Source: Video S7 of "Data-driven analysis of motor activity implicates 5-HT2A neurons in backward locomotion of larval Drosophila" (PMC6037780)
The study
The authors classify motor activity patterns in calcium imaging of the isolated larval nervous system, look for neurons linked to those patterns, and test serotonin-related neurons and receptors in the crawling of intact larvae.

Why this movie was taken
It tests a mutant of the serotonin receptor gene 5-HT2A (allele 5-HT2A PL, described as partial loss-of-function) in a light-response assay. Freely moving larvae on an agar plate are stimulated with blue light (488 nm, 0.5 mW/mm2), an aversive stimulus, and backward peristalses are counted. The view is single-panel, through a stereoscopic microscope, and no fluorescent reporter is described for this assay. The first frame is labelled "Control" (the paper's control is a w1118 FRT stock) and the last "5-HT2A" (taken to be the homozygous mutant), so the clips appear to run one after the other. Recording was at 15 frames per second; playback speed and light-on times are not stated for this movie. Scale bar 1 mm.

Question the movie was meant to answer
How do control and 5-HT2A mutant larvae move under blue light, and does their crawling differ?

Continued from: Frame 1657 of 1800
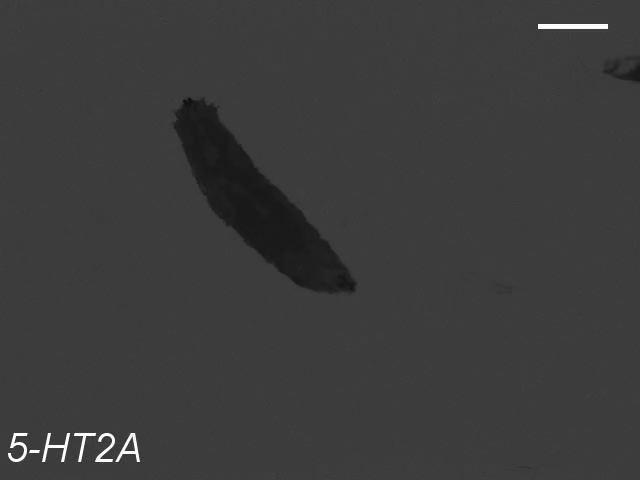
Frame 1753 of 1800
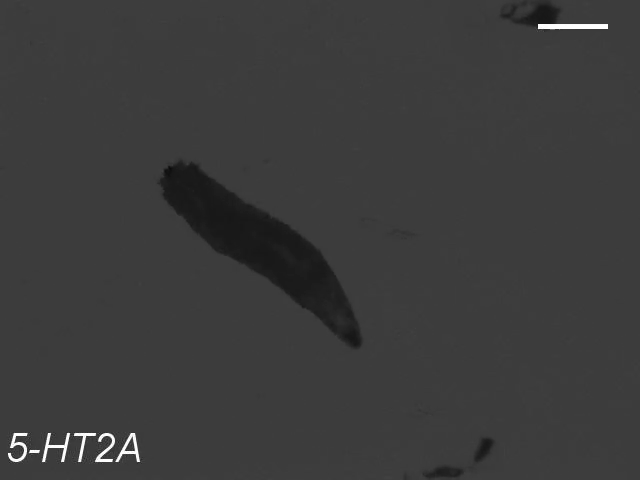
The 5-HT2A mutant leaves its pause, crawls forward in the dark, then reverses its steering without stopping for long. Relative to the agar debris, head and tail each gain about 1.5 mm by frame 1721, in three tail thrusts of roughly half a millimetre about 25 frames apart, with no backward step. A widening of the body travels from tail to head with these strides, so forward waves can be followed here. The head nearly stalls between 1689 and 1705 and the front blunts while the tail still gains about 0.3 mm, so posterior segments were probably catching up ahead of the next head extension.

By 1737 the head has swung about 0.7 mm to the opposite side while the tail stays fixed, as expected if one-sided anterior contraction changes sides. The body becomes slightly S-shaped, the older bend persisting behind the new one. By 1753 the tapered head reaches out and the tail gains about 0.5 mm, so propulsion resumes along the new heading.

Reduced receptor function thus leaves left-right steering switchable, and no retreat appears after the light.

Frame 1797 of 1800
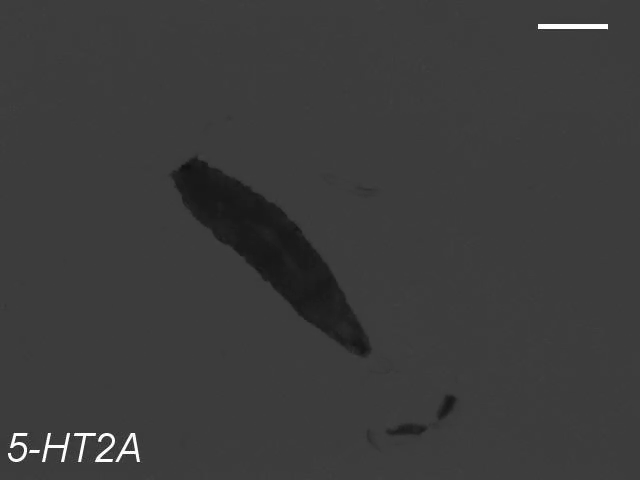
The 5-HT2A mutant ends its clip crawling forward in the dark, with its tail advancing in two distinct steps that probably mark successive peristaltic strides. Relative to the agar debris, head and tail each gain about 1 mm. The tail moves about 0.4 to 0.5 mm between frames 1768 and 1775, holds through 1790, then gains about 0.4 mm by 1797. Its terminal outline becomes rounder and more drawn in after each step, as expected when posterior segments shorten. The head advances on either side of the first tail step, stalls and blunts by 1790, then thrusts forward with the tail. That paired thrust fits the visceral-piston phase, although no wave is resolved mid-body.

The S-shaped bend opens into a shallow arc as rear segments follow the new heading. No retreat occurs.

Reduced receptor function leaves this rhythm intact, if slower than the control's. Fewer retreats in light would fit a role for 5-HT2A in backward drive. The slower running cannot be assigned to weaker arousal after light, because this animal's stride rhythm was already slow before it, and one animal per genotype cannot establish either effect.

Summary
Larval crawling depends on segmental motor circuits in the ventral nerve cord. In other larval work, tail-to-head waves drive forward crawling, head-to-tail waves drive backing, and one-sided anterior contraction turns the animal. Serotonin may bias the choice between these programs. Times are frame numbers. The supplement gives 2x speed; if playback is 30 frames per second, each light period lasted about 21 s.

The control larva crawled, cast its head and backed up once before light (tail step at 181–187). It bent sharply as the light came on (313–317), stepped back twice by 0.4 to 0.5 mm (349–367 and 430–457), then turned and crawled forward from about 507. The light went off between 625 and 628, a further turn followed within a few frames, and a fast forward run lasted until about 891.

The 5-HT2A mutant uncurled, crawled and cast its head before light (905–1204). Under light (1216 to about 1525) it paused, bent past a right angle by 1255, made at most one small backward shift, then crawled forward. It kept crawling and steering to 1797. Forward strides show as separate tail thrusts, and the control's two retreats in light show a narrowing that travels tailward.

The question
The movie answers this partly. Both larvae turned sharply under blue light and later crawled forward (control 507–625; mutant 1407–1522), so reduced receptor function left turning and forward propulsion available. They differed in retreat: the control made two backward peristalses, whereas the mutant's tail shifted back only about 0.2 mm (1228–1234), without a clear head-to-tail wave and possibly as posterior segments re-lengthened. This direction fits 5-HT2A promoting backward peristalsis under aversive light. However, the control also retreated once before light, and there is one animal per genotype. The movie illustrates a difference but cannot establish it or its cause.

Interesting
1. The control ran about twice as fast as the mutant after light-off (control 697–891; mutant 1529–1653), with strides every 12 to 15 frames against about 24. Weaker post-stimulus arousal is one reading, but confidence is low because the mutant's rhythm was already slower before light (about 24 frames against 15); only the control sped up. Stride rate and length before and after light could be tracked in many larvae, with neuronal 5-HT2A rescue.

2. Control retreats came early in the light, and forward crawling replaced them before it ended (507–625). Sensory adaptation, or a switch from retreat to escape, could explain this. The order is clear, the mechanism unknown. Varying light duration and repeating pulses while imaging class IV neurons would help separate them.

3. The control bent within about three frames of light onset, whereas the mutant stayed nearly straight for about 33 frames before bending. A slower response in the mutant is possible, but confidence is very low: the control's cast may have coincided with onset, and in the same assay one control larva of another genotype (UAS-Shibire) bent by about 18 frames while another (trh-Gal4) made its first sharp bend only after about 75. Light delivered during straight runs, with every frame scored, could measure turn latency in both genotypes.

